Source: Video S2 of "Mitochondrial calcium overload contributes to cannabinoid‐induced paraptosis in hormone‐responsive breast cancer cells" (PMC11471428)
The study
The authors treat MCF7 human breast cancer cells with a fixed mixture of four phytocannabinoids (THC, CBG, CBN and CBD) and use inhibitors, stains and electron microscopy to find out how the cells respond.

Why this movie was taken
To test whether the response to the mixture depends on making new protein. Cycloheximide (CHX) blocks protein translation. The matching figure uses the mixture at 39 µM, with or without CHX given at the same time. Living cells are filmed in culture by transmitted light on a CytoSMART Lux2 imager; there is no fluorescent marker. Two fields are shown side by side, presumably mixture alone and mixture plus CHX, but neither the frames nor the paper says which side is which. The printed clock runs from 0 to about 22 h 45 min. Scale bar 100 µm.

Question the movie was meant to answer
Does blocking protein translation change how the treated cells look over time, and in what way?

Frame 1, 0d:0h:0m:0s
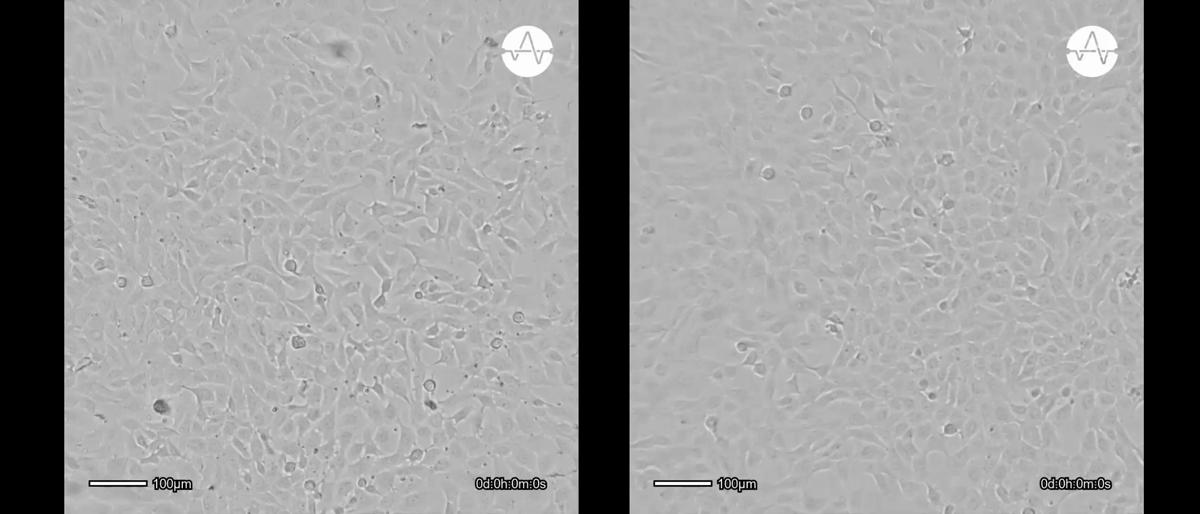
MCF7 cells are breast cancer cells of epithelial origin that grow as an adherent sheet, held flat by attachments to the dish and to each other, while their ER, mitochondria and ion transport keep protein folding and cell volume in balance. Cannabinoids are lipophilic and can disturb membranes, mitochondrial and ER calcium, and proteostasis. The test is whether the cells' response needs newly made protein. In other cells, paraptosis, a death in which ER and mitochondria swell into vacuoles, is typically blocked by cycloheximide, whereas damage from existing components need not be. Cycloheximide can also harm cells by itself over a day.

At time zero both populations are largely intact. Most cells are thinly spread in a nearly continuous sheet, so they give little contrast in transmitted light; in the close-up, faint nuclei, some with nucleolus-like spots, lie in smooth cytoplasm without obvious large vacuoles. The few rounded cells could be dividing or losing adhesion, and the dark, granular one is probably dead. The left-hand population already has more spindly, retracted cells and small particles, while the right-hand one looks more cobblestone-like, so later differences must be judged against each field's own start. Which culture received cycloheximide is unknown.

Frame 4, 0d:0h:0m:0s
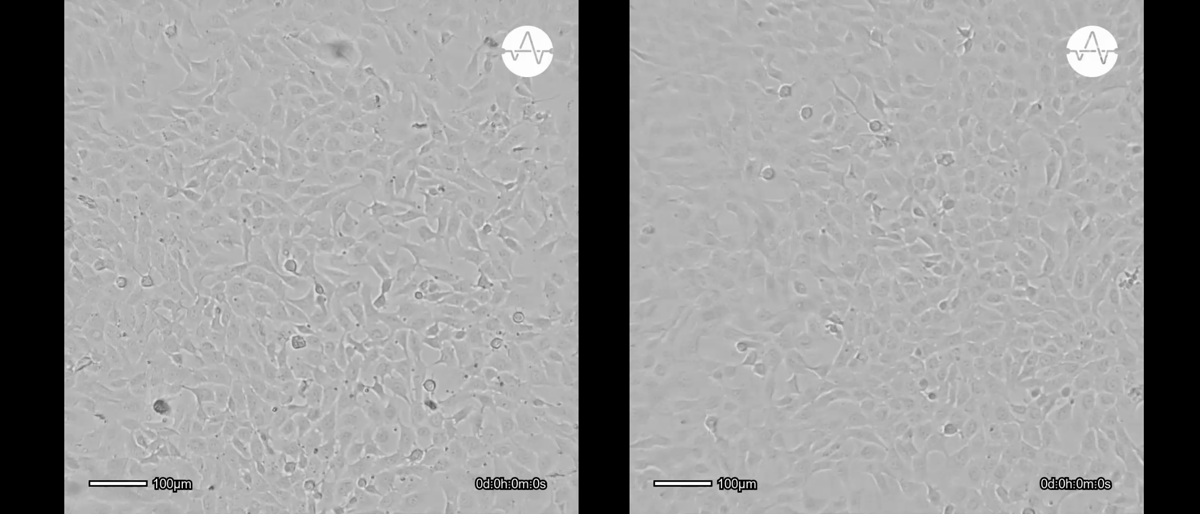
The cells have not visibly changed, and the clock still reads zero, so no biological time has passed and the lack of change says nothing about whether either treatment is acting. This is a second look at the starting state.

In the right-hand culture, most MCF7 cells are still spread and joined to their neighbours, with faint oval nuclei, some with nucleolus-like spots, and no obvious large vacuoles in the cytoplasm. That makes a useful baseline: swelling of ER or mitochondria large enough to see by transmitted light should stand out later against this smooth cytoplasm, although smaller swelling would be missed. The sheet is not perfect, however. A few compact or rounded cells and a shrivelled clump, probably dead cells, beside a small gap were present from the start, so they cannot be counted as later responses to the cannabinoids or cycloheximide.

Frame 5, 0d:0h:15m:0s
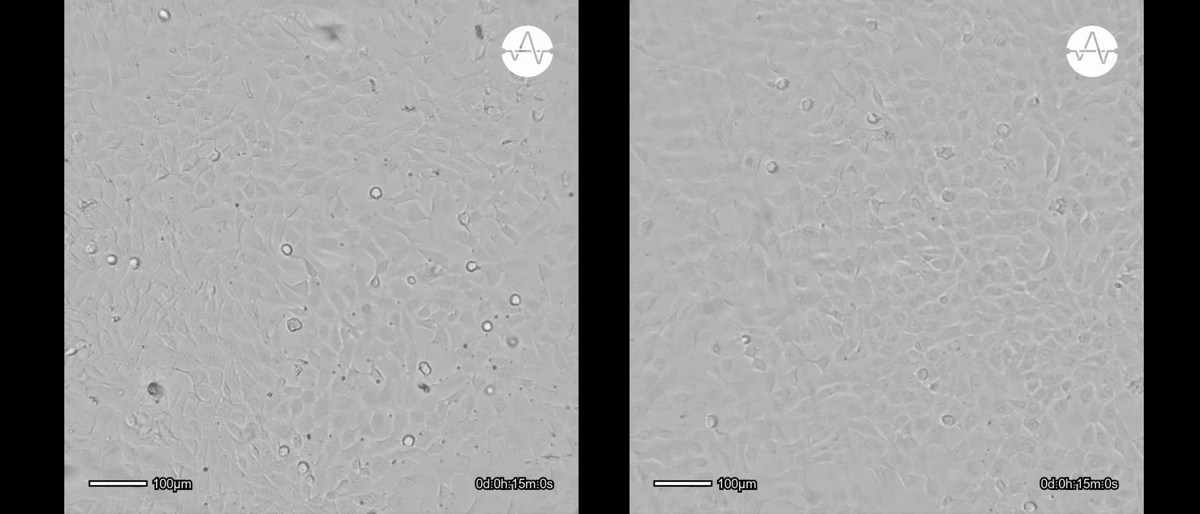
Both MCF7 populations remain attached and largely confluent after 15 minutes, with no clear wave of vacuolation, rounding or detachment. The flatter, less defined cell bodies mostly reflect a focus shift, so they are not good evidence of spreading or swelling.

On the left, the dark granular cell, the angular refractile cell and most of the rounded cells persist, so they are not new casualties. One retracted, branched cell appears to have become a refractile sphere beside a thin process, probably by losing adhesion or entering mitosis; a single case cannot be assigned to treatment.

In other cells, cycloheximide can stop translation within minutes, but existing proteins last much longer, so matching behaviour this early would not show that the response is translation-independent. The left sheet now looks more cobblestone in places, so the spindly appearance I noted at time zero was probably partly focus-dependent and is a weaker baseline difference than I suggested.

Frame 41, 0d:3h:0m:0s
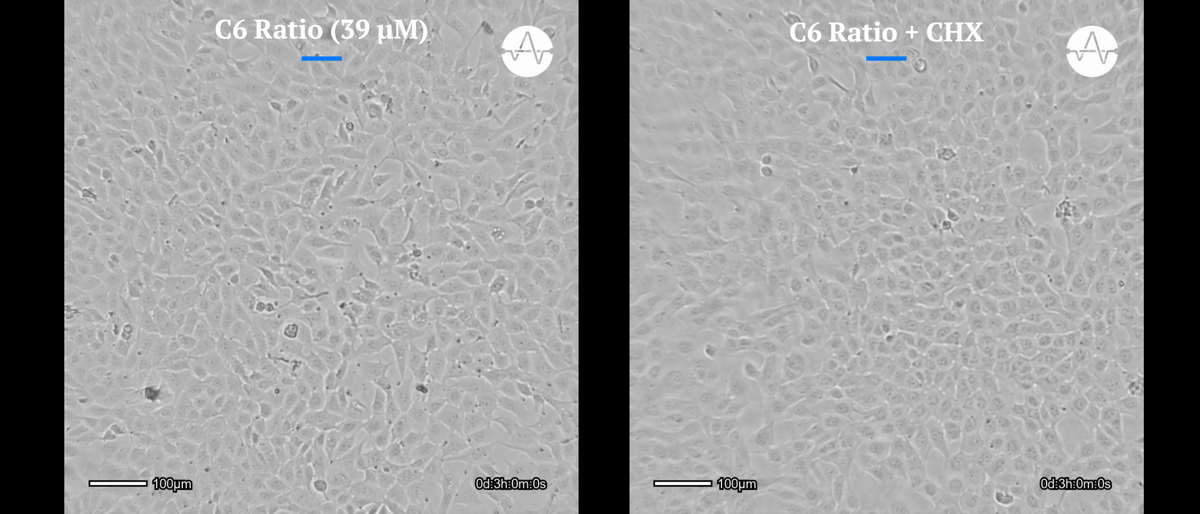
Both MCF7 sheets remain attached and confluent after three hours, and cells in both complete division. In the mixture-alone culture, the refractile sphere I left as mitosis or lost adhesion at 15 minutes is a pair by 30 minutes and then flattens, so it was dividing, and other spheres follow it. In the cycloheximide culture, several rounded cells become close pairs within the first hour. Another, apparently the same cell throughout, stays spherical from 15 minutes to at least 2.5 hours, then is a pair at three hours. That long rounding may mean slowed mitosis, but one cell cannot say whether either drug is responsible. Cells that entered mitosis with their cyclins already made could probably finish with little new translation.

The first swelling begins quietly. By 2 h 30 to 2 h 45, one or two mixture-alone cells hold a cluster of small clear vesicles beside the nucleus, and a few more do by three hours, while the cycloheximide sheet stays smooth. Nuclei and cell borders stand out because focus shifted abruptly in each field, so that change is not condensation or swelling.

The labels now settle what I called unknown: mixture alone (39 µM) is on the left, mixture plus cycloheximide on the right.

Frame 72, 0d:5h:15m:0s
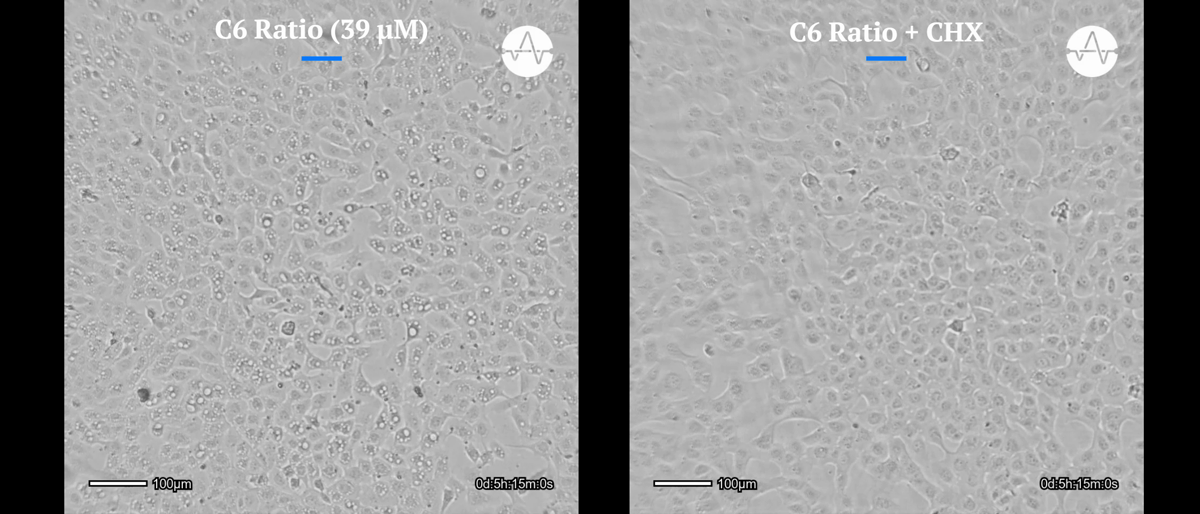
The MCF7 cells treated with the mixture alone are filling with vacuoles, while those also given cycloheximide show no comparable change. The few vesicle-bearing cells present by 3 h are joined by many more from 3 h 15 to 3 h 30. By 4 h many cells carry clusters, and by 5 h 15 the vacuoles are larger and widespread, often crowded around the nucleus, though neighbouring cells differ in timing. Clearly outlined vacuoles rise from about 20 in the field at 3 h 30 to over 200 at 5 h 15, against fewer than ten with cycloheximide. Fluid is probably entering existing compartments, which may also fuse.

The cells vacuolate while still attached, and occasional rounded cells still become pairs, so this is not immediate lysis or mass detachment. Swollen ER or mitochondria, as in paraptosis, would fit, but transmitted light cannot exclude enlarged endosomes or macropinosomes.

The cycloheximide contrast suggests that vacuolation needs ongoing translation, either for a short-lived protein or because new proteins load a stressed ER. Protection could still prove to be only delay. The mixture-alone sheet now looks less spindly, which weakens my suggestion of early retraction.

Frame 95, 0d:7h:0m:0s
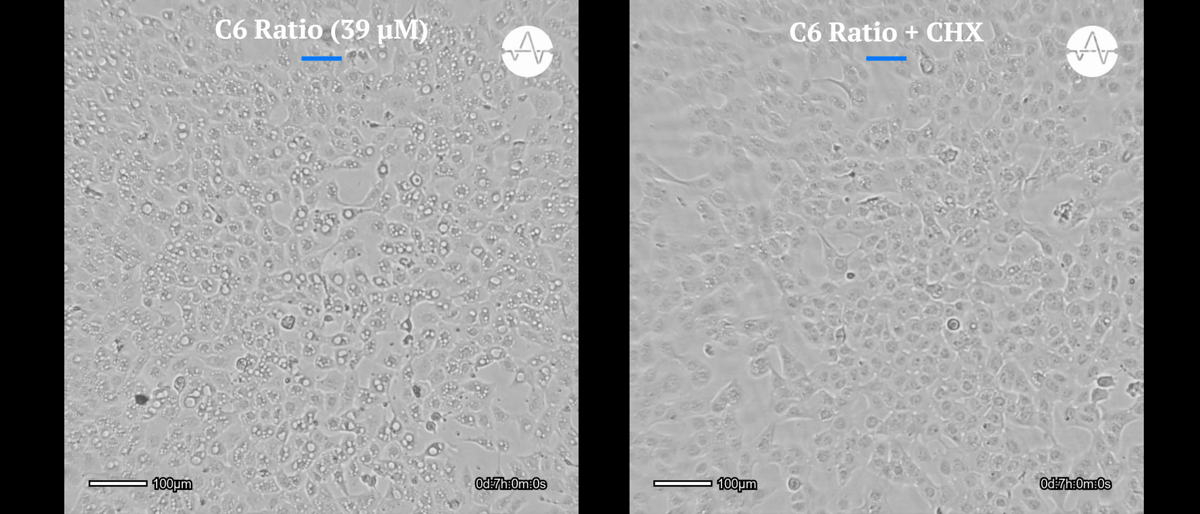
In the mixture-alone culture, vacuolation is still advancing: more MCF7 cells carry vacuoles, and existing ones enlarge steadily between 5 h 15 and 7 h. Some cells hold a few vacuoles, or one dominant vacuole as large as a nucleus, while neighbours keep clusters of small ones. Water probably follows ions or retained protein into these compartments, and fusion may help, though I cannot follow individual mergers.

Most vacuolated cells remain attached, so their plasma membranes probably still hold. Two cells round up by 5 h 45, become pairs by 6 h and then lose their rounded outlines, consistent with division and respreading. Some cells therefore still complete mitosis as their neighbours swell.

The cycloheximide sheet remains mostly flat, strengthening the case that vacuolation needs translation. Its protection may be incomplete: a few cells look granular or finely vesiculated at 7 h, although sharper focus contributes. One cell there rounds by 5 h 45 and stays spherical, perhaps in delayed mitosis or losing adhesion.

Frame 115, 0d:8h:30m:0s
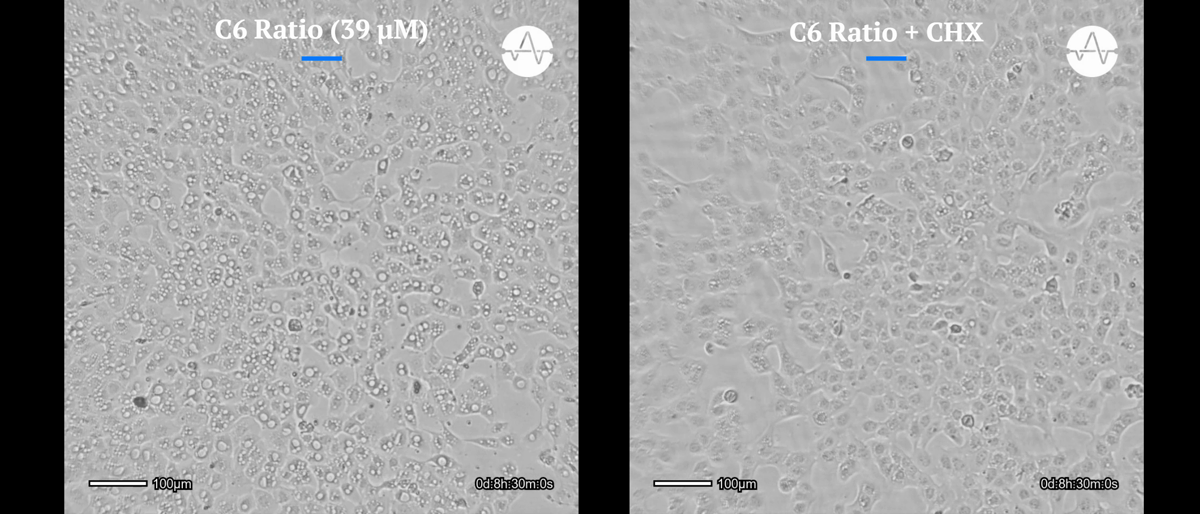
The MCF7 cells given the mixture alone are filling with vacuoles more completely, and many now have vacuoles packed through most of the visible cytoplasm. Separate vacuoles remain crowded together within single cells, so enlargement must outpace any fusion. Smooth-edged clear areas appear by 7 h 30 and persist. They may be gaps opening as cells contract, although very thin, fluid-filled blebs would look similar. One vacuolated cell there rounds up by 8 h 15 and is two granular bodies side by side by 8 h 30, more like late division than fragmentation. Most neighbours stay attached, so cell loss lags well behind vacuolation.

The cycloheximide sheet stays largely flat, with only scattered, finely vesiculated cells. It is still dividing: the cell that had stayed round since about 5 h 30 becomes a pair by 7 h 45, after some two hours of rounding, and two cells that rounded only at about 7 h to 7 h 15, one with a bar across its middle like a metaphase plate, are pairs by 8 h. Mitotic entry and exit therefore continue hours into the treatment. The slow cell suggests that some mitoses are delayed, but not that they fail, and one of its daughters is still round at 8 h 30.

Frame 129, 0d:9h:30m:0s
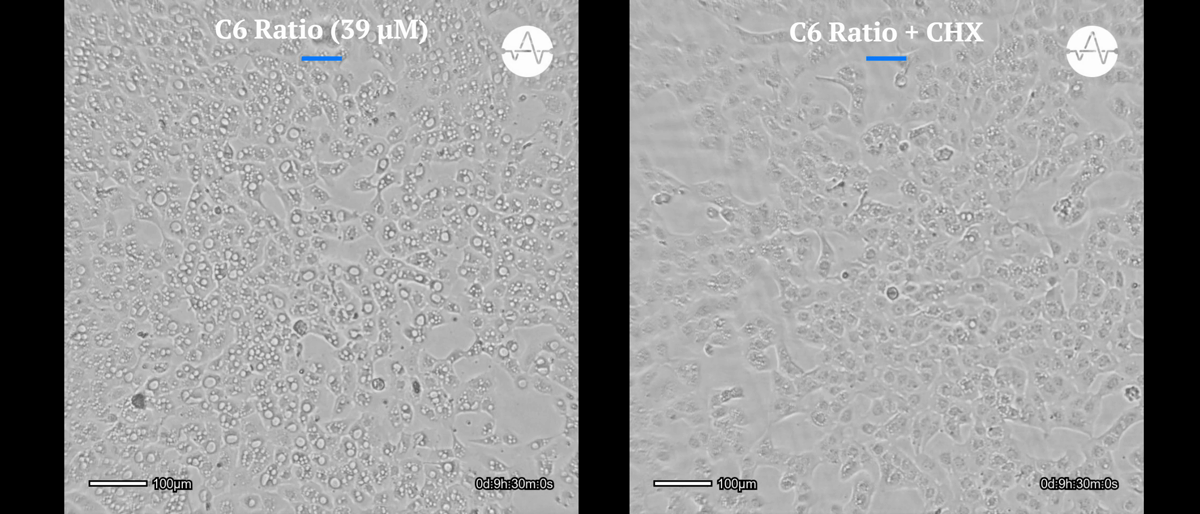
The MCF7 cells given the mixture alone now lose ground as a sheet while their vacuoles go on enlarging. Individual clusters stay recognisable through the hour, but vacuoles more than 12 µm across increase by roughly half, so influx, probably helped by fusion, has not yet reached a limit. Several clear areas widen, including one beside the dark rounded cell, and neighbouring cells are drawn into narrow bridges around them. This favours gaps from retraction over fluid-filled blebs, probably as cell contraction overcomes weakening adhesion. The two granular bodies of 8 h 30 separate by 8 h 45 and flatten by 9 h 15, so that vacuolated cell did divide. One more has rounded up by 9 h 30, but most remain attached.

In the cycloheximide culture, further rounded cells become pairs by 9 h and then lose their round, refractile outlines, consistent with division. Rounding there still looks mostly mitotic rather than toxic. A new sphere appears by 9 h 15. Fine vesicles are a little more evident in some cells, but nothing approaches the packed vacuoles of the mixture alone.

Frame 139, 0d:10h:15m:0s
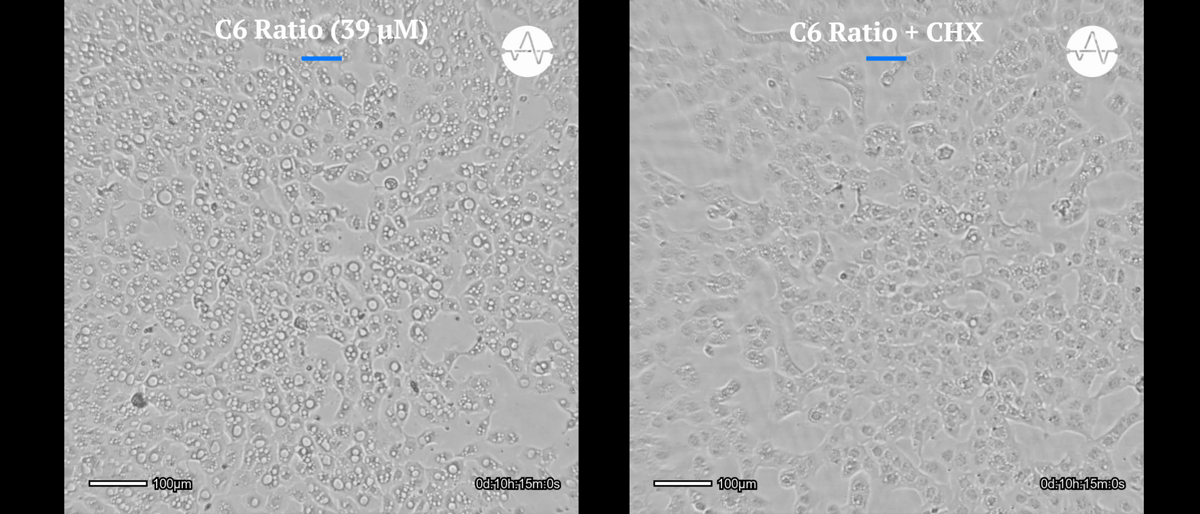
Several heavily vacuolated MCF7 cells in the mixture-alone culture are dividing, so their cytoskeleton and cell-cycle machinery still work. The cell that had rounded by 9 h 30 becomes a pair by 9 h 45 and then respreads, so that rounding was mitosis. Two neighbours round by 9 h 45, one with clear vacuoles still inside, and by 10 h 15 give way to narrow, paired shapes, probably late division. The dark cell beside the gap does not divide, but it is the angular, refractile cell that was already there in the first quarter hour and has hardly changed since, so it was probably dead before the mixture could act and should not be counted as a response.

Vacuoles keep enlarging and the gaps widen a little, so swelling and retraction go on together.

In the cycloheximide culture, a sphere also splits by 9 h 45 and flattens. Mitotic entry normally draws on newly made cyclin B, so division this late suggests either that translation is only partly blocked or that these cells had stored enough beforehand. The sheet still lacks packed vacuoles, so even partial inhibition might suffice.

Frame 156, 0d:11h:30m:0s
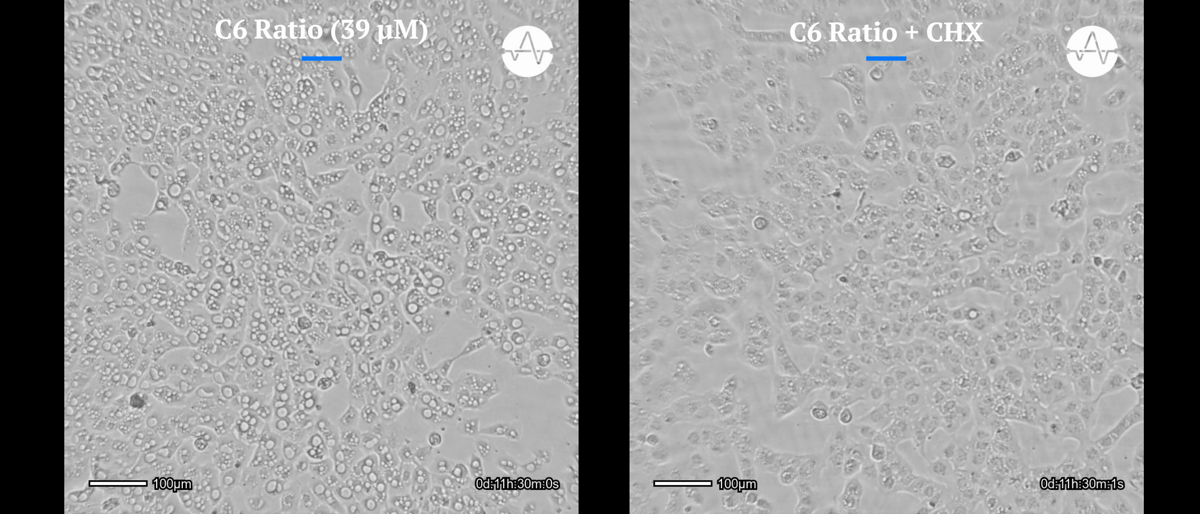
In the mixture-alone culture, retraction is now clearer than the slow vacuole growth: the gaps widen, and MCF7 cells at their edges are drawn out into strands that still hold attachments. Remaining vacuoles enlarge modestly, and one packed cluster of small vacuoles gives way to fewer, larger ones. That suggests fusion, although overlapping cells could mislead.

Swollen cells still divide. One sphere beside a gap becomes a pair by 10 h 45 and loses its rounded form by 11 h 15; another, round at 10 h 45, splits and respreads by 11 h 30. A few other cells turn round and granular, with vacuoles visible in some, so mitosis and early death cannot yet be separated. The dark rounded cell stays undivided.

The cycloheximide sheet remains mostly flat, with a few finely vesiculated cells. A sphere there becomes two round cells by 11 h 15, and another cell rounds up, further support for incomplete translation block. Sparing from large vacuoles therefore persists without a complete halt to division.

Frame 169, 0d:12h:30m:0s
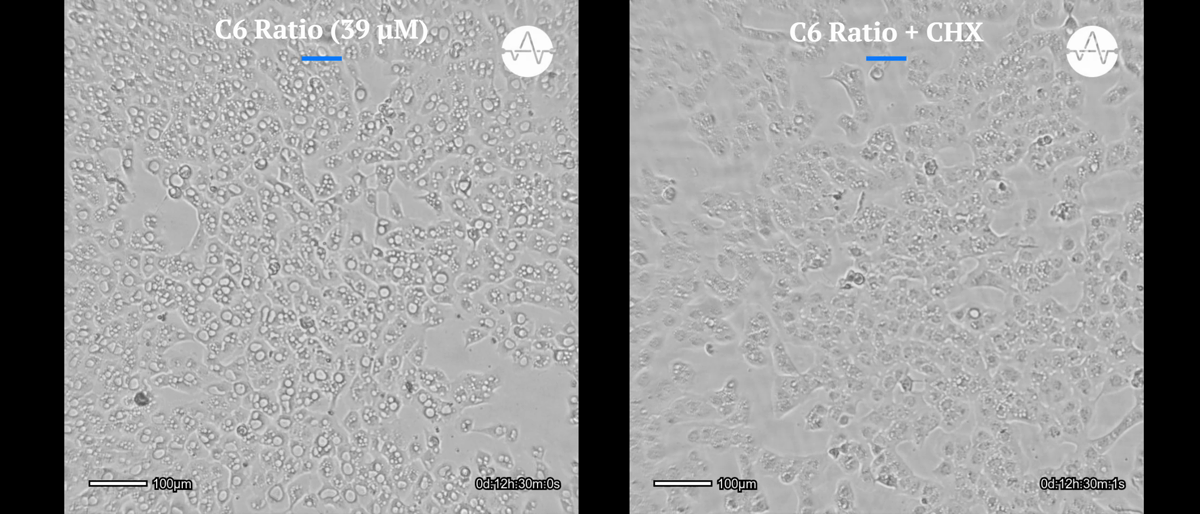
In the mixture-alone culture, adhesion is now failing at some gap edges. A bridge of cells across the large gap, stretched thin at 11 h 30, has parted by 12 h 30. In another gap a stretched cell shortens until only a thin tether holds it, beside a smooth arc of cells and a knot of rounded, vacuolated ones. Contractile tension probably exceeds what the remaining attachments can bear. Large vacuoles still become more numerous, so swelling has slowed rather than stopped.

Mitosis continues here: one granular sphere becomes a pair by 11 h 45 and respreads by 12 h, and another narrows into a pair by 12 h 15. A nearby sphere stays undivided all hour, so arrest or early death is possible.

In the cycloheximide culture, the two round cells flatten by 12 h 15, supporting the division I inferred. Two adjacent cells round together by 11 h 45 to 12 h, and one has split by 12 h 15, so the resulting cluster is probably mitosis rather than blebbing. Vesiculated cells stand out more and small clear areas appear, so cycloheximide spares cells from massive vacuolation without fully protecting them; its own toxicity could contribute.

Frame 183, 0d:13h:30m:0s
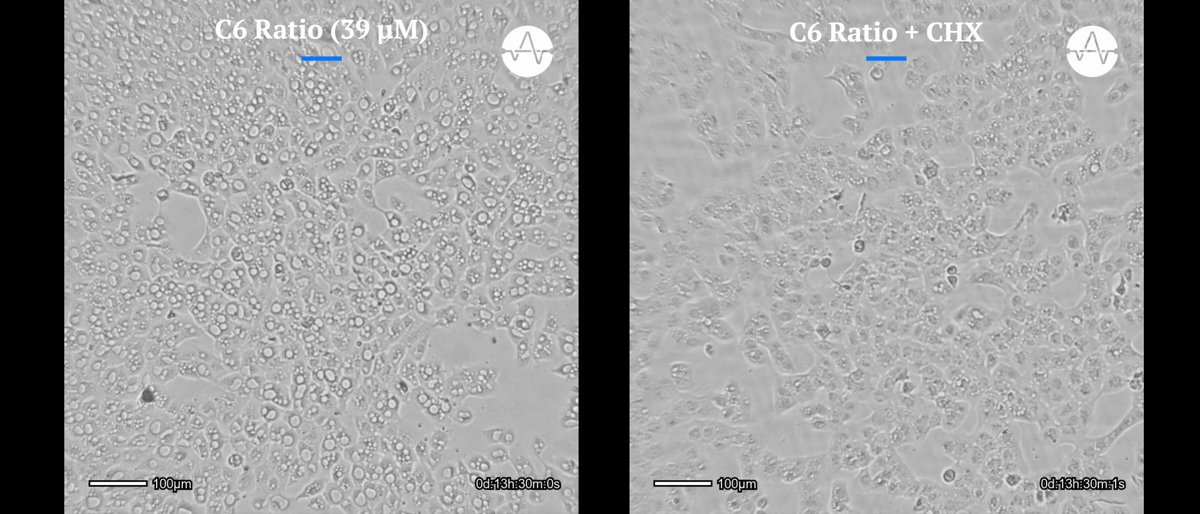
The mixture-alone culture keeps retracting at its gap edges, and its vacuoles keep coarsening. Vacuoles more than 12 µm across increase by about a fifth over the hour, and in one cell two elongated vacuoles pressed side by side at 12 h 30 have become fewer, rounder ones by 13 h, probably by fusion. Swelling has slowed but not levelled off. The knot of vacuolated cells at the upper gap draws down to a small round body on a thin tether by 13 h. Another gap opens into a smooth arc by 13 h 30, as if adhesion keeps yielding to contraction. The dark, undivided bodies have been dark since the start, so they record no new death. One sphere elongates into a pair by 13 h 15, probably dividing, while another shrinks to a small dark body, so round cells meet different fates.

In the cycloheximide culture, the cluster of rounded cells narrows and flattens by 12 h 45 to 13 h, confirming mitosis. The sphere nearby is a different cell, which rounds at 12 h 45 and stays undivided. Another sphere, present at 13 h, is a pair by 13 h 30. Smooth gaps also open there without packed vacuoles, so retraction does not require massive vacuolation.

